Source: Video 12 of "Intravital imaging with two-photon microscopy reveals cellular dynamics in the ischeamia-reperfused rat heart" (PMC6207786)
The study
The authors film the beating left ventricle of living, anaesthetised rats by two-photon microscopy, holding the heart surface with a suction stabiliser. They block a coronary artery with a balloon (ischaemia), then release it (reperfusion).

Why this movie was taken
It uses an irradiated Wistar rat that received bone marrow from GFP rats, so GFP (green) marks donor marrow-derived cells, including white blood cells; the recipient's heart muscle should not carry GFP. Red is 70-kDa dextran injected into the blood. Blue is second harmonic generation, a label-free signal from ordered fibres; the paper does not say which. Protocol: 30 min ischaemia/30 min reperfusion. Single panel, 512 × 512 pixels. Acquisition is stated as 15 frames/s with real-time playback, but the related figure shows frames every 5 min with t = 0 at reperfusion, and many movie frames are repeats, so the true interval and start time are unsure. Scale bar is given as 50 µm (figure) or 100 µm (supplement).

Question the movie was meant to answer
Do the green, red and blue signals in the heart tissue change over time with ischaemia/reperfusion, and if so where and how?

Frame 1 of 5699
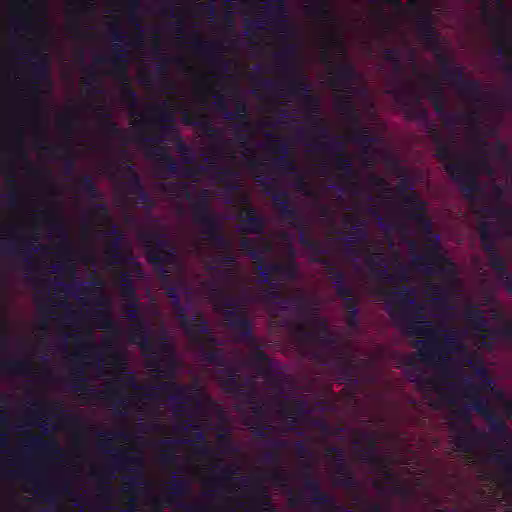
The left ventricular wall pairs long, parallel cardiomyocytes with capillaries running alongside them, so oxygen diffuses only a short way into muscle that contracts at every beat. Dextran marks the plasma here: it fills many thin, roughly parallel streaks, probably capillaries, and at least one much wider channel, probably a venule or small arteriole, that runs along the same axis. The dim lanes between them are where the muscle cells should lie. Second harmonic signal is weak and speckled across these lanes, and could come from myosin in the sarcomeres, from collagen around the fibres, or from both.

An intact endothelium largely retains 70-kDa dextran. Ischaemia starves the muscle and endothelium, and in other studies reperfusion adds oxidative injury, barrier leak, capillary plugging and leukocyte adhesion. The experiment therefore asks whether plasma escapes or fails to return, whether GFP-marked donor marrow cells gather, and whether fibre order changes.

At this moment dextran remains concentrated in vessel-like tracks, though a diffuse patch beside the wide vessels could be leak, out-of-focus plasma or motion blur. No clear GFP-positive cell stands out, so there is no visible leukocyte build-up. Filled vessels do not prove flow, because trapped plasma would also fluoresce, so one frame cannot separate ischaemia from early reperfusion.

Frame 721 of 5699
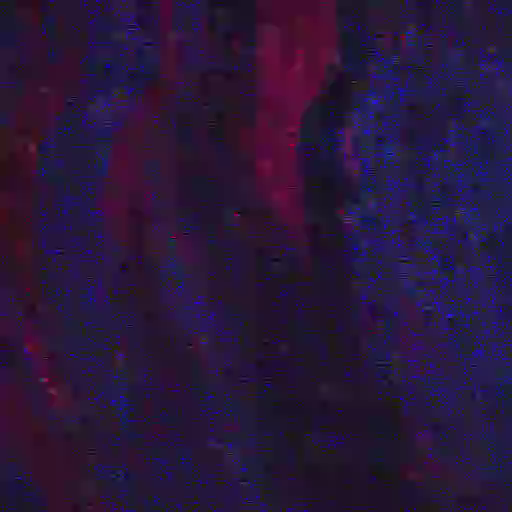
The wall has slid sideways and probably changed depth, so the muscle in view shows fewer dextran-filled capillaries than at the start without having visibly lost perfusion. The move can be followed through roughly the first 80 frames: one wide plasma-filled vessel travels inward from near the margin, the parallel capillaries are carried toward the opposite side, and a dark band and strongly second-harmonic tissue come in behind it. The field then settles. Blocked inflow would empty vessels where they lie, not carry them along.

The wide vessel still holds dextran and tapers out of view, probably by leaving the optical plane, though an obstruction would look similar. Its repeated change in tilt fits cardiac and respiratory motion. The dark band beside it may be vessel wall or perivascular tissue; its lack of dextran argues against heavy leak there. The stronger second harmonic signal arrives with the slide, so it probably reflects different tissue in plane rather than newly ordered fibres.

A few GFP flecks show along a capillary and a lower wide channel during the first few dozen frames, before those vessels slide away. Donor cells, or autofluorescent debris, are therefore probably already present at the start; none gather around the vessel now in view.

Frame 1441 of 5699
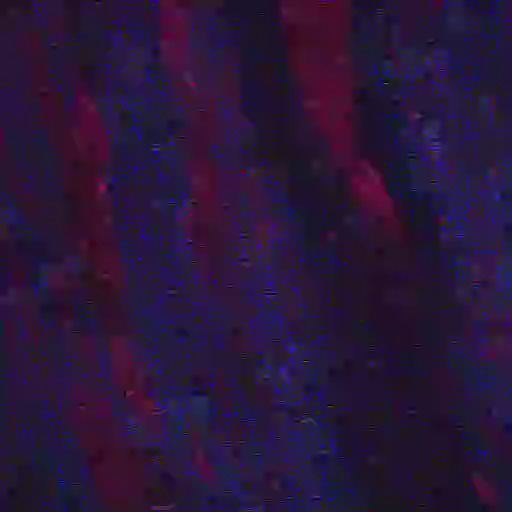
The heart muscle keeps moving, and its microvessels still hold plasma; I see no sustained response to ischaemia or reperfusion over this interval. The same wide vessel and its dark border stay recognisable but tilt, shift and briefly kink, as expected when the wall beats and breathes, partly while each image is being scanned.

Dextran now fills several narrower parallel vessels more clearly than at the previous note, but they fade and return between the two. This supports movement through the focal plane over lasting capillary loss or refilling. The wide vessel's tapered end also varies in reach, which weakens the case for a fixed obstruction.

The dark band remains low in both dextran and second harmonic signal, so gross plasma leak and dense ordered collagen there both look unlikely. Perivascular space, or shadowing by overlying blood, could explain it. Second harmonic signal elsewhere fluctuates without a trend, and no distinct GFP-positive cells have accumulated.

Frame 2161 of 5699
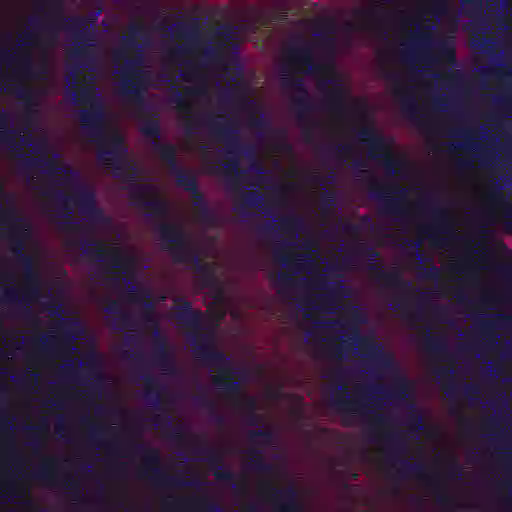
The wall has drifted back toward its opening position, and GFP-positive, donor marrow-derived material returns with it. The wide tapered vessel and its dark border move from the middle of the field to one corner, the parallel capillaries and the wide central channel of the first frames come back into view, and dextran signal rises as second harmonic signal falls, reversing the opening slide. Because vessel layout and both signals change together, this is movement to richer microvessels, not refilling of empty ones.

GFP stays sparse until this layout returns, then recurs as flecks along the central channel and as a curved streak at one capillary. Similar flecks lay along these vessels in the opening frames, so exposure explains their appearance better than recruitment. Their recurrence along vessels could still mean retained blood cells: in the reperfused beating mouse heart, neutrophils adhere and microthrombi form within capillaries [PMC6803816]. Perivascular macrophages or autofluorescence could look similar, and motion during scanning smears cell outlines, so I cannot tell whether any cell has left its vessel.

The central channel's blurred edge leaves plasma leak possible but unproven. Strong bending between images fits wall motion.

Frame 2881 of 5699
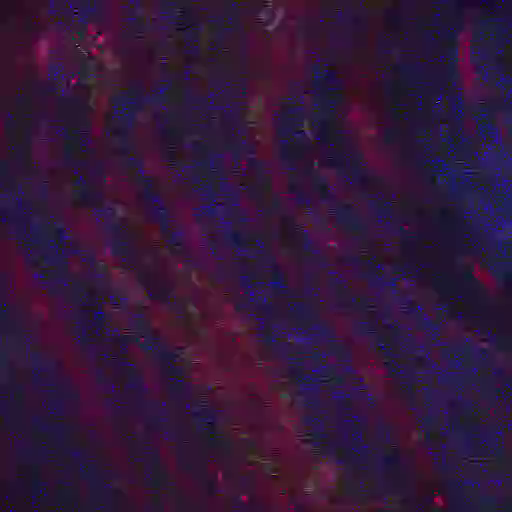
GFP-marked donor cells, or fragments of them, stay visible along the wide central channel through most of this interval and become somewhat more frequent near its end. The flecks recur at the channel in most views, and late on also appear beside neighbouring capillaries. Leukocytes or platelets held at the wall would fit, but second harmonic signal also creeps upward, so a slow change of depth could be exposing resident cells.

A new element touches the field late: for a moment a dextran-rich patch with a very bright body shows at the upper margin, then leaves. A separate dextran-bright body also comes and goes at a lower corner. Something rich in plasma marker therefore lies just outside the imaged muscle, and wall motion is bringing it briefly into view. Leaked plasma, surface fluid or a larger vessel could each explain it.

The central channel repeatedly carries compact dextran-bright spots and wavy streaks, some next to GFP. These could be plasma squeezed between packed blood cells, or dextran taken up by phagocytes or endothelium; broad-spectrum autofluorescence is another possibility. The capillaries stay filled while bending with the wall, and the dark perivascular zone still excludes dextran, so gross leak within this muscle is not evident.

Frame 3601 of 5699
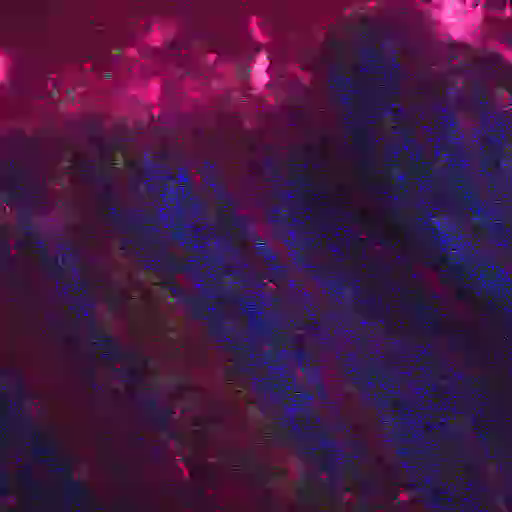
A dextran-rich compartment has begun to intrude on this muscle, entering and leaving repeatedly with the moving wall. It first covers the upper margin within a few dozen frames of the last note, returns several times in nearly the same form, is scarce through the middle of the interval, and visits more often toward the end. Separate capillaries remain filled between visits. The abrupt entries, and the compartment's straight lower border, fit a structure that the beating wall brings into plane partway through a scan. Plasma that has pooled after leaking elsewhere, surface fluid or a large vessel could fill it; plasma seeping steadily between these muscle cells would not clear so completely.

The brightest bodies inside it shine in more than one channel, so they could be dextran-loaded dying cells or phagocytes, or strong autofluorescence.

GFP-positive flecks become clearly more numerous, about twice as many as over the previous interval even in views without the compartment. Retained donor cells would fit. But second harmonic bands between vessels strengthen over the same period, so the resting plane has probably shifted, and exposure of cells already there fits as well. The dark perivascular zone still excludes dextran.

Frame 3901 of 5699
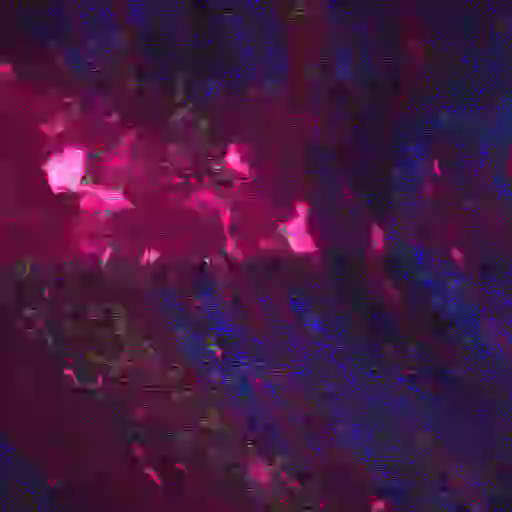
The beating wall keeps carrying the dextran-rich compartment in and out of the imaged plane, now more often than before. It makes at least eight separate visits in this interval, from a sliver at the upper margin to about a third of the field, and between them the same parallel capillaries return still filled. In some visits ordinary muscle lies on both sides of a straight-edged band, as expected if the wall moved in and back out within one scan. Plasma diffusing through this muscle should not clear and reappear so completely, though leaked plasma pooled at another depth remains possible.

The compartment may be a larger vessel or fluid at the heart surface. Its brightest bodies could be dextran-loaded phagocytes or autofluorescent debris, stretched by motion.

GFP flecks recur along the central channel but are more numerous in views that include the compartment than in steadier views without it, so depth and motion probably govern their visibility as much as recruitment does. A dextran-bright body recurs at the lower end of the channel in many views. Second harmonic signal shows no sustained change.

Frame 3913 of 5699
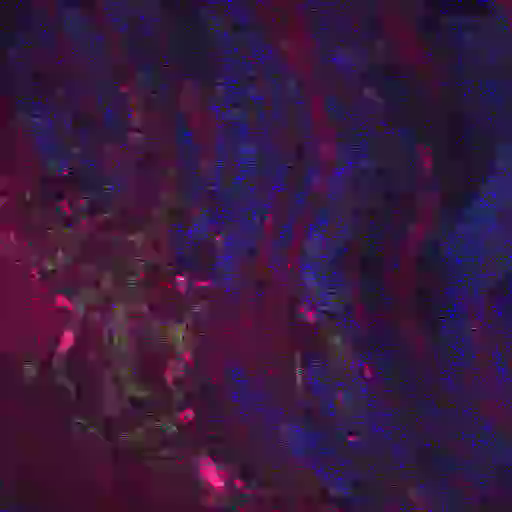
The beating wall has most likely carried the dextran-rich structure back out of the imaged plane, which strengthens the motion explanation and further weakens the case for leak. The band across the muscle and its brightest body are gone within the first half of this short interval, and parallel capillaries and fibre signal now occupy that place. Escaped plasma could not drain, nor a loaded phagocyte crawl away, that fast if the movie plays in real time. Diffuse dextran remains only along the edge the band extended from, so the vessel or surface fluid probably lies just beyond it.

With the band gone, GFP shows as a loose mesh of curved flecks near that edge, beside small dextran-bright bodies. Fainter flecks were already there, so this is probably better exposure of donor cells, or of autofluorescent debris, rather than fresh recruitment. The capillaries still hold plasma. Stronger second harmonic signal between them probably reflects fibres returning to plane.

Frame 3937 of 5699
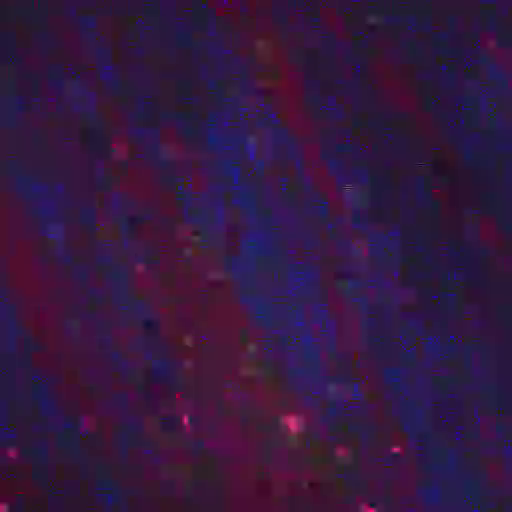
The muscle has swung back to a flatter, steadier position, and its donor-cell and plasma signals change with that movement rather than with a tissue response. The GFP mesh is already gone a few frames after the last note, leaving scattered flecks along the central channel. If playback is real time, so many adherent leukocytes could not leave that fast, so the mesh was probably a passing plane of cells or autofluorescent debris, smeared by motion.

The dextran-rich zone briefly reappears along a different border, then disappears. I was therefore too confident in placing it just beyond one edge; it more likely lies above or below this plane, perhaps at the heart surface.

One compact dextran-bright body recurs beside the lower central channel, changing in size and brightness. Its steady place suggests something held in the tissue, possibly a dextran-loaded perivascular phagocyte. The parallel capillaries keep their plasma, though that does not prove flow, and second harmonic signal between them shows no sustained change.

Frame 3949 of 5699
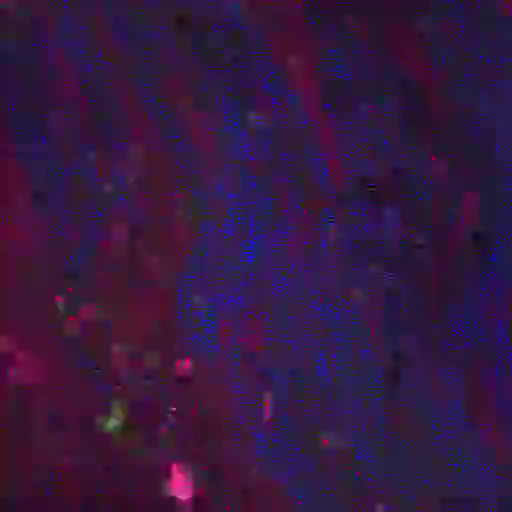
The wall has bent again, and this movement, more than any tissue response, explains the new arrangement of vessels and cells. The upper capillaries keep nearly the same place but stand more upright, while the lower central channel swings sideways, as a beating or breathing wall would shear, especially if it moves during the scan.

A compact GFP cluster now lies beside the lower channel, with little dextran signal. That separation makes it a better donor-cell candidate than the mixed-signal flecks, perhaps an adherent leukocyte or perivascular macrophage. Its appearance with the movement argues for exposure rather than recruitment.

Several dextran-bright bodies near the channel show little GFP, so they are probably not labelled donor cells; recipient phagocytes, trapped plasma or autofluorescence remain possible. The largest still lies at the channel's lower end and appears to have swung with it, so it is probably the body seen before and held in the tissue. The capillaries still hold plasma, and second harmonic signal between them shows no lasting change.

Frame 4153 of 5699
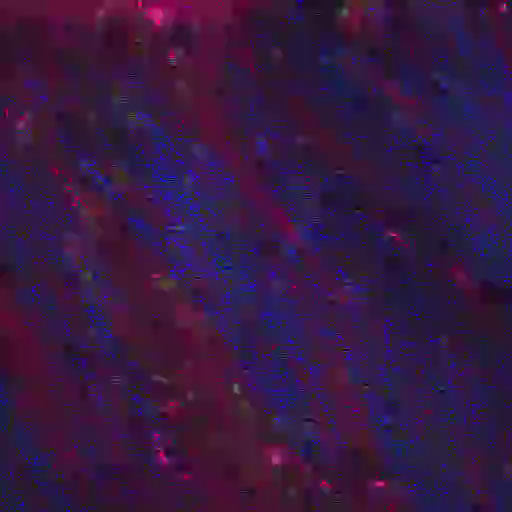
The heart wall keeps cycling through recurring positions, and comparing like with like shows no net microvascular response here. The capillaries and fibre lanes return several times to nearly the same oblique arrangement, bending or standing upright in between. Each time, the same long central capillary holds plasma and GFP flecks stay few along the lower channel, so neither capillary loss nor steady donor-cell build-up is evident.

The dextran-rich compartment visits at least four times. It covers the upper muscle soon after the last note, touches the upper border, spreads over the lower side, then grows across about a third of the field late in the interval before shrinking to the upper margin. Its large bright bodies and nearby GFP flecks become conspicuous with it and mostly recede with it, so they probably share a layer at another depth. Fluid or blood at the heart surface, carrying cells and debris, would fit; a large vessel or leaked plasma pooled nearby remains possible.

The compact GFP cluster cannot be followed through these changes, so its exit from the plane is likelier than detachment, and I cannot call it adherent. The dextran-bright body, by contrast, reappears near the lower end of the channel whenever the oblique position returns. Second harmonic signal recovers with that position, giving no sign of lost fibre order.

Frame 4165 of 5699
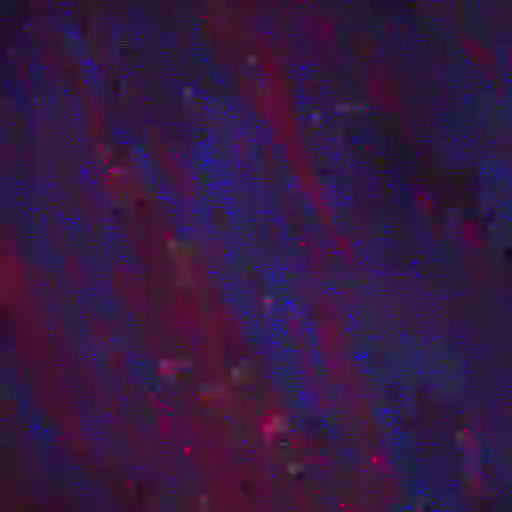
The wall has slid and sheared again, carrying capillaries, muscle lanes and cells together, so I see no vascular or immune response. The step is complete within the first few frames and the tissue then holds still. Structures move toward the upper margin, while the upper capillaries also swing sideways and stand more upright. The long central capillary keeps its plasma throughout.

The dextran-rich zone has left the upper margin. A slide in that direction could carry it out of view without any depth change, so this step does not support my separate-layer idea over a neighbouring vessel or leak. Escaped plasma would hardly clear so abruptly.

A dextran-bright body beside the lower channel and a GFP fleck farther up it appear to travel by similar amounts, with the tissue. That tentatively suggests material held in or against the wall, such as phagocytes or adherent cells, rather than carried in flow. Second harmonic lanes tilt with the muscle, giving no evidence of altered fibre order.

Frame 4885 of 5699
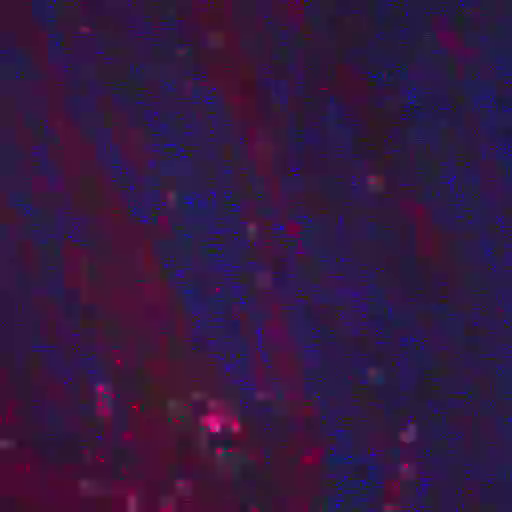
The dextran-filled compartment intrudes on this muscle far more often and more widely than before, in about half the views here and covering up to half the field. It enters from the upper muscle, crosses the whole wall as a band or lies over the lower side, and clears each time, while the same parallel plasma-filled capillaries return. Its clearing argues against plasma seeping between these muscle cells. Its growth could mean that a fluid pool is thickening, perhaps fed by leak, or that the imaged plane or the stroke of the beat has shifted toward it; this view cannot separate them.

At its fullest, the compartment has an even, fibre-free interior about as bright as before, with bright bodies mainly along its edges. This favours a fluid pool at the heart surface or a large vessel. The bodies could be phagocytes or adherent blood cells at that boundary; many combine dextran with other signals, so autofluorescent debris remains possible. Its straight edges probably come from movement during the scan.

A dextran-bright cluster, at times with a GFP fleck, recurs at the lower end of the central channel in nearly every steady view, so it is probably held in the tissue. GFP flecks in those views are no more frequent than before, so recruitment is not supported. Second harmonic lanes return without a lasting change.

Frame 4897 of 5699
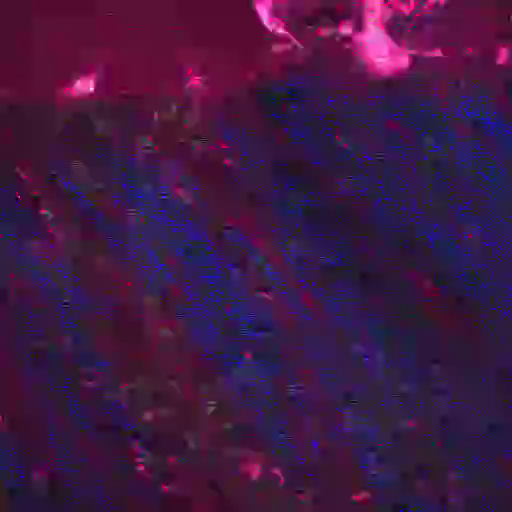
The wall has swung the dextran-filled compartment back into the imaged plane, so this is again tissue movement rather than a burst of capillary leak. The compartment enters the upper muscle almost at once. It then becomes shallower but reaches along the whole upper border, while the capillaries tilt into an oblique arrangement and keep their plasma. Leaking plasma would be expected to spread gradually from vessels, not to arrive in one step and then retreat on one side as it extends on the other.

Bright bodies also lie inside the compartment, and their pattern changes greatly, so my view that they mainly line its edges was too firm. They could be loose cells, clumps or debris in fluid, though scanning during movement would also distort attached cells.

Small GFP flecks become more numerous below the compartment and along the lower channel. Arriving with the shift, they are probably newly exposed donor cells or autofluorescent debris, not fresh recruitment. A dextran-bright body persists near the lower channel, but I cannot confirm it is the same one. Second harmonic lanes tilt with the muscle, without evidence of lost fibre order.

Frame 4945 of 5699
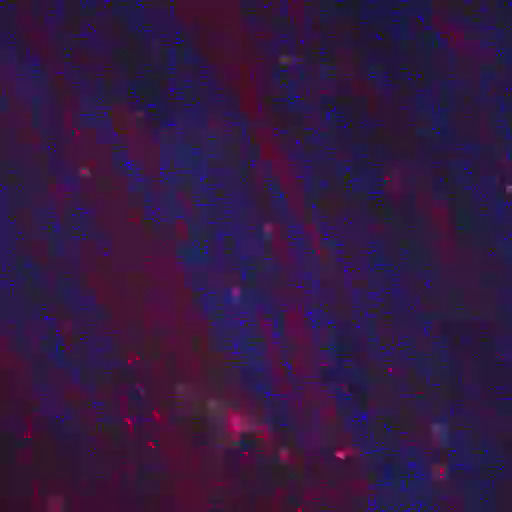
The beating wall is most likely dipping a separate dextran-filled layer into the imaged plane for part of each scan, while the muscle's own capillaries keep their plasma. The compartment leaves the upper border, reappears along the lower one, then covers one side of the upper muscle with many bright bodies, and is gone by the end. When it lies along the lower border, the long central capillary is only slightly displaced from its present position, so sideways sliding cannot account for its arrival. A change of depth partway through the scan would. I was therefore too ready to let a simple slide explain its earlier exit; fluid at the heart surface now seems likelier than leak into the muscle itself, though leaked plasma could be what fills that layer.

GFP flecks multiply beneath the compartment and become sparse once it goes, so exposure again outweighs recruitment. A dextran-bright cluster with faint GFP remains by the lower channel. It is there both when the compartment lies at the opposite side and when it is absent, so it is not the compartment's edge; a retained phagocyte is possible.

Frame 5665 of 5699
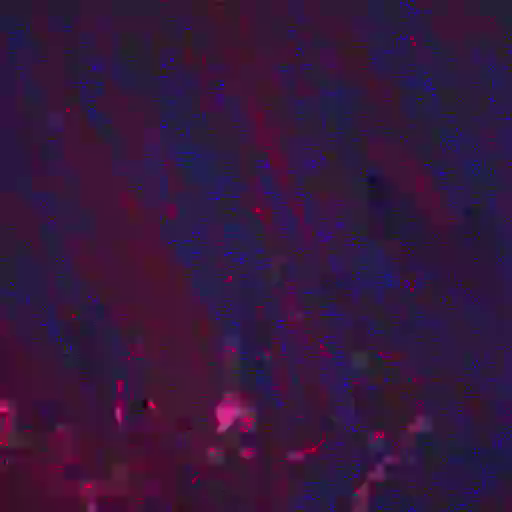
The wall is still cycling through its positions, and the dextran-filled compartment now dominates: it appears in about two-thirds of the views in this interval and at its largest covers nearly 60% of the field. It comes and goes more than a dozen times, along the upper border, across the middle or over the lower side, often with bright bodies along its edges. Yet the same oblique capillaries and second harmonic lanes return between visits, so the muscle's own microvessels show no lasting loss of plasma or fibre order. The steady growth of these visits is the clearest lasting change so far. A thickening pool of leaked or surface fluid would explain it; so would a slow shift of the plane toward that layer, or a larger stroke of the beat.

A dextran-bright body at the lower end of the central channel recurs in the steady views at nearly the same place among the capillaries. This favours retained material, possibly a dextran-loaded phagocyte. It shines in several channels, so autofluorescent debris remains possible. It is slightly larger and brighter than early in the interval, with more bright bodies nearby, which could mean uptake or a small depth change.

GFP flecks are more numerous around the compartment's visits and are now sparse and faint, so donor cells show no sustained accumulation.

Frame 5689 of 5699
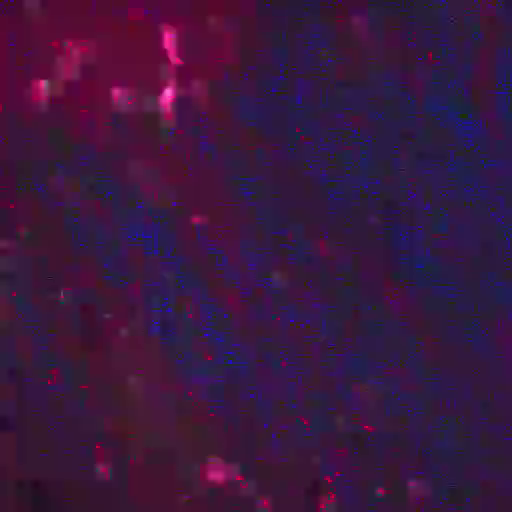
The beating wall carries the dextran-filled compartment through the imaged plane once more, and the movie closes with the muscle's own microvessels showing no lasting response I can separate from motion. The compartment is first limited to the lower border, then abruptly covers the upper third with an even, fibre-free interior, and finally shrinks to one upper corner that still holds several bright bodies. Swapping borders this way fits a depth change during the scan, probably through surface fluid, better than plasma spreading from capillaries.

GFP flecks become numerous just before the compartment's upper visit, remain so during it, then thin out, so exposure again explains them better than recruitment.

The muscle's capillaries end fainter and less continuous, but the fibre lanes have shifted too, so this is not evidence of lost perfusion. The dextran-bright body near the lower channel briefly appears as two, perhaps because the tissue moved during the scan or because a second body came into view. One ends a little nearer the lower border, a small shift of the kind seen as the wall moves, so one retained body remains likely though not certain.

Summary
The left ventricular wall supplies its parallel muscle cells through capillaries running alongside them. Dextran marks their plasma, GFP marks donor marrow-derived cells, and second harmonic signal marks ordered fibres, myosin or collagen. In the first few dozen frames plasma-filled vessels carry a few GFP flecks; the wall then slides, bringing a wide tapering vessel beside a dark band into view (721, 1441). By 2161 it has drifted back, and the opening vessel layout and GFP flecks return together. From about 2790 a dextran-rich, fibre-free compartment begins to enter and leave, and its visits grow: about a fifth of views over 2881–3601, half over 4165–4885 and two-thirds over 4945–5665, when it can fill nearly 60% of the field. Similar plasma-filled capillaries return between visits. At 5689 it occupies an upper corner. Beating and breathing explain each visit, but not the growth by themselves. The movie lasts about 380 s at 15 frames/s, but the true times, and so the ischaemia and reperfusion phases, are unsure.

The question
This movie answers it partly: all three signals change over time, but I cannot tie any change to ischaemia or reperfusion. GFP flecks lie along and beside vessels at the start and again from 2161, become about twice as frequent by 3601 even without the compartment in view, then level off and tend to fall; second harmonic signal rises over the same period, so exposure by a shift in depth fits as well as recruitment. Dextran stays in capillaries in the steady views, while the separate compartment becomes steadily more frequent and larger without becoming brighter. That could be leaked or surface fluid accumulating, or the plane or the beat shifting toward it. Second harmonic signal falls as the wall drifts back before 2161, climbs slowly to about 4200 and then eases, so it is not trendless, but fibre remodelling is not shown. No phase marker or stable depth reference is visible.

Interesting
First, the compartment's growth is the clearest lasting change. Its interior is even, fibre-free and about as bright as plasma in the wide vessel seen earlier, and it never spans a whole image in the views examined, as if it crosses the plane for only part of each scan. I am moderately confident that it is a separate layer of plasma-like fluid, probably at the heart surface; a large vessel is possible. In another suction-stabilised heart study, suction left the surface vessels without visible damage [PMC9773169], so suction injury should not be assumed. Cardiac-gated depth stacks over time, rinsing the surface and a sham heart would separate leak from a moving plane.

Second, a bright body at the lower end of the central channel recurs at nearly the same place in the later steady views (3937, 4885, 5665) and becomes brighter. It and the compartment's bright bodies shine in the other channels more than dextran-filled vessels do. One retained body is likely, but it could be a dextran-loaded phagocyte, dying cell or autofluorescent debris. Spectral imaging, a no-dextran control and macrophage staining would decide.

Third, a dark zone beside the wide vessel excludes dextran and most second harmonic signal (721–3601). It could be vessel wall, perivascular space, fat or optical shadowing; its identity is a guess. Endothelial, smooth-muscle and lipid labels with depth stacks would decide.

